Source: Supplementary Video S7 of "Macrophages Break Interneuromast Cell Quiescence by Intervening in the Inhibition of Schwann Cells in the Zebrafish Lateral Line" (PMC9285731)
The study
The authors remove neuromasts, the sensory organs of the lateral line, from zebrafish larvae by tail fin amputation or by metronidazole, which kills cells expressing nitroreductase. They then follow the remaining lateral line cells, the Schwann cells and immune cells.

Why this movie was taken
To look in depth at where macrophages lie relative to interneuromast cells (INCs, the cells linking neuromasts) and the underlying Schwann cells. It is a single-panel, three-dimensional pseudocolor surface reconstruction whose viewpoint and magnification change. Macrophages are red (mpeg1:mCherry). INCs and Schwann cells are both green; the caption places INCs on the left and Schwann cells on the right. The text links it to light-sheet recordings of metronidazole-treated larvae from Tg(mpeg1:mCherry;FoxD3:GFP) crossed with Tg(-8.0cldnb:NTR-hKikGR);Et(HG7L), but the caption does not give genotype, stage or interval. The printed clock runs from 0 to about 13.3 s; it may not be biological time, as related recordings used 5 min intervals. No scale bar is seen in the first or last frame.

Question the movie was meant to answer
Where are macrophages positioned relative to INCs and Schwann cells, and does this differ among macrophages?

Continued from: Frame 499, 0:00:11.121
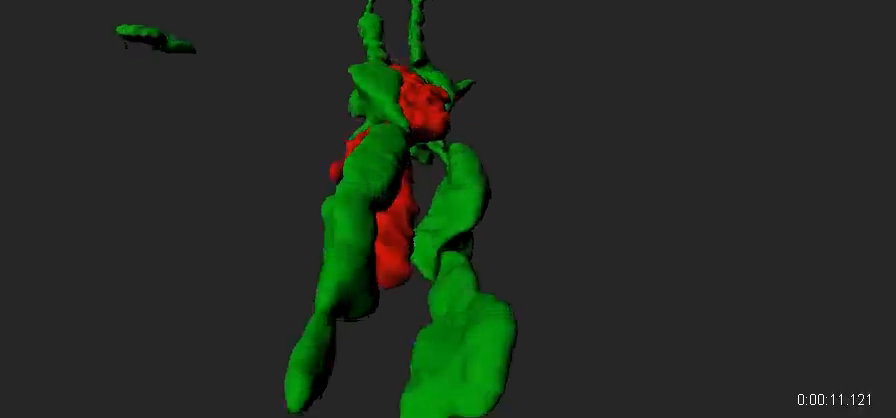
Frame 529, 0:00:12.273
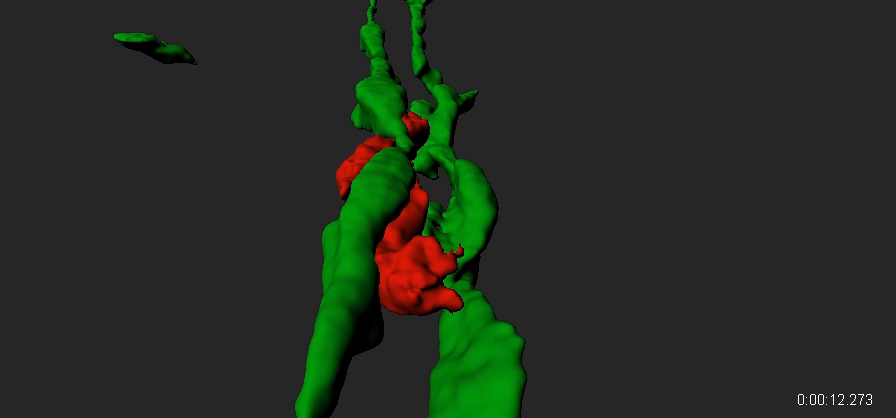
The macrophage in the lower channel is now reaching from the INC side toward the Schwann cells. After the arrangement at 11 is held, the step to 12 replaces its smooth, elongated body with a broad, lobed one. Its back stays along the INC mass, while blunt, finger-like protrusions cross to overlap the Schwann strand. It probably anchors beside one partner while probing the other, so the choice of partner looks flexible, though overlap in depth could mimic contact.

In the same step, most of the compact mass higher up disappears from the channel, leaving a small remnant, while the piece on the INC's outer side enlarges. Material may have passed behind the chain, or separate cells may have moved.

Its departure exposes a branched Schwann process joining the lower segment, so the fragmentary links I noted at 11 were probably partly hidden or lost in rendering, not damage. The far INC constriction also fills in; remodelling or threshold change could explain that.

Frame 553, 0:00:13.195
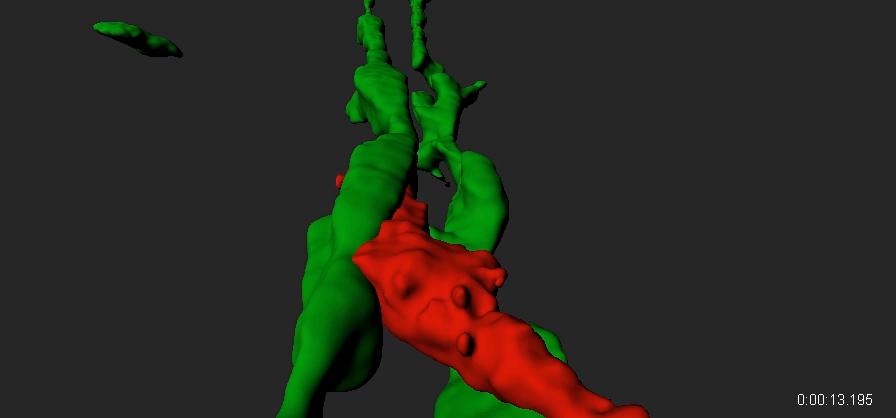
A macrophage mass now bridges both partners more broadly than at any earlier point. In the step to 13, the lobed body that had only reached the Schwann strand with fingers becomes a thick band. Its pointed corner overlaps the INC mass, its bulk fills the channel, and a long arm crosses over the Schwann cells and beyond them. The piece on the INC's outer side shrinks to a speck and the remnant higher up disappears, so one cell may have drawn its material forward. The outline more than doubles on screen, but much of that comes from the mass now lying nearer the viewer; allowing roughly for perspective the gain is modest. A second macrophage could have joined, but none is needed to explain it. Small knobs on the surface could be short protrusions or engulfed material; neither can be told from a surface model.

The far INC constriction I said had filled in is back, so that change was probably threshold variation or reversible remodelling. Both tissues persist around the macrophages, giving no clear sign of damage, though the mass hides part of the Schwann strand.

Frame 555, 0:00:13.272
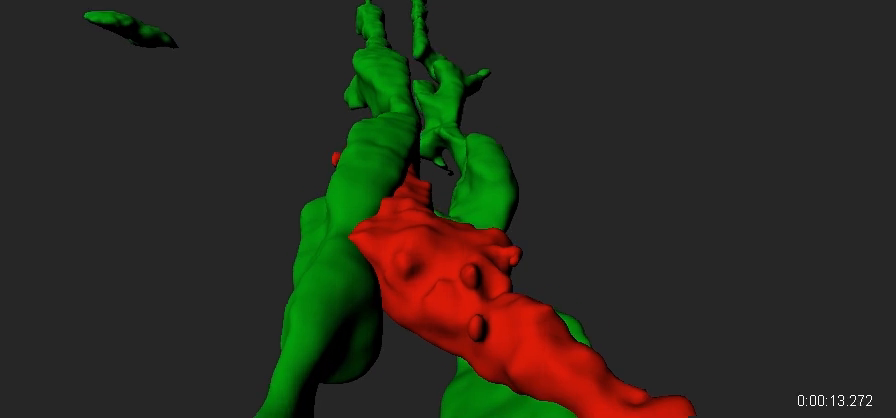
The macrophages, INCs and Schwann cells do nothing new in this interval: every outline, down to the knobs on the macrophage mass, is kept while the view moves slightly closer, as expected if the recorded time point at 13 is still being held. The apparent lengthening of the macrophage's outer arm is therefore perspective, not growth.

Through this small shift, the mass still meets the INC at its pointed corner, tapers up the channel behind the INC edge, and lies across the Schwann strand, which remains visible above and below it. That fits a macrophage, or two touching ones, bridging both partners, though membrane contact remains unproven.

So far, macrophages have occupied the INC side, the Schwann side and the space between, and changed places between time points. Position thus differs among macrophages but looks temporary, favouring patrol along both tissues. What they do there, whether clearing debris or signalling, cannot be read from surfaces.

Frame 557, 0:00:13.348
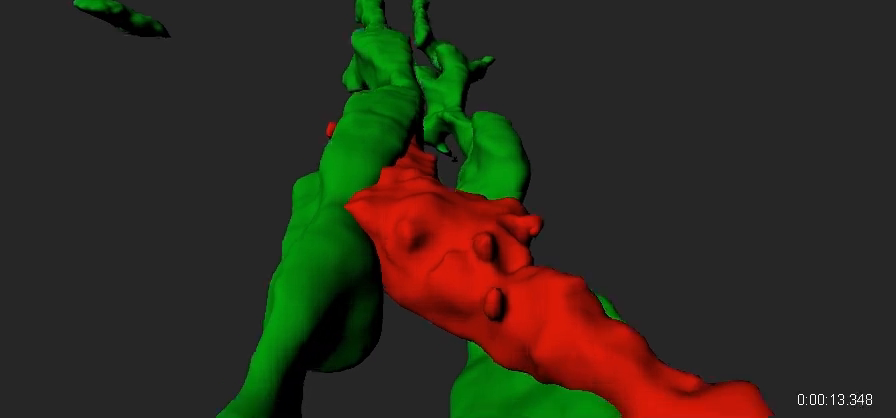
The macrophages, INCs and Schwann cells still do nothing new. The recorded time point at 13 remains on display, and every outline is kept while the view moves closer, so the larger macrophage arm is perspective rather than growth.

The approach adds a little about depth. The macrophage mass slides slightly over the lower end of the upper Schwann segment, hiding a thin edge that showed before, so at least this part lies in front of the Schwann strand rather than within it. Its pointed corner still meets the INC.

Closer up, a curved seam and sharply rimmed knobs mark the mass. These could be separate surfaces intersecting, which would fit two touching macrophages, or folds and short protrusions of one cell. Neither engulfment nor membrane contact can be read from them.

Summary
Interneuromast cells (INCs) link lateral line neuromasts and run beside Schwann cells. In other work, INCs can rebuild neuromasts and Schwann cells restrain them (PMC4823859, PMC3957165). This movie shows macrophages moving along and between these two tissues while both persist. At 0 they overlay the INC strand, lie near Schwann cells and stretch through the channel between. By 4 the large macrophage has retracted and probably sent an arm through the Schwann strand; at 5 it partly re-extends. At 6 it advances a lobe, at 7 that lobe is lost, and at 8 its channel portion swells again. At 9 it has left that stretch, rear included, and at 10 macrophage material fills channel that had been empty, while an upper group stays near the original site. At 11 much of it lies along INCs, at 12 it reaches toward Schwann cells, and at 13 a broad mass spans both. This is most simply one macrophage travelling along the line, with others possible. Every change comes in one step at a whole number, so the clock probably counts 14 recorded time points, 0 to 13, with unknown real intervals.

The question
Partly answered. Macrophages lie on the INC side, on the Schwann side, in the channel between, or spanning both, and these positions differ among macrophages and over time. The frame at 0 shows the mixture; 6 shows a lobe nearer the Schwann strand than the INCs; 10.814 shows one portion beside an INC and another over Schwann cells; 13.348 shows a mass overlapping both. Position therefore looks temporary rather than a fixed partner choice. Surface models cannot prove membrane contact, separate touching macrophages or track each one between time points. The shared INC and Schwann label leaves tissue identity resting on the caption, and one recording without a control cannot show what neuromast loss changed.

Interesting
1. A macrophage probably reaches through the Schwann strand: between 0 and 4 an outer arm grows as the channel portion shrinks, and their combined outline ends where it began. Glial gaps could be passageways between tissues. Confidence is moderate for the arm but low for the bulk passing through, because at 8 the channel portion gains far more than the arm loses. Sparse macrophage labelling with a membrane marker and faster imaging would test this.

2. One INC link is open beside the large macrophage at 0 to 2, joined from 3 to 7, open again at 8 and joined at 9 after the macrophage leaves. Macrophages might reversibly displace thin links. However, another link opens at 1 with no macrophage beside it, so rendering loss may explain both. Confidence in any real break is low; raw membrane images, with and without macrophage depletion, would distinguish these.

3. Macrophage material advances along previously bare channel from 9 to 13. In the study's Video 5, labelled cells also run to and fro along the line, one covering roughly 170 µm in about 1.4 h, so the line may guide patrol. Confidence is moderate for the advance, low for function: in other work, macrophages engulf dying hair cells but removing them barely changes hair cell regeneration (PMC7820375), and INCs were not tested there. Tracking in untreated and treated larvae, with Schwann ablation, would test guidance; macrophage depletion with ErbB-pathway and INC-proliferation readouts would test function.

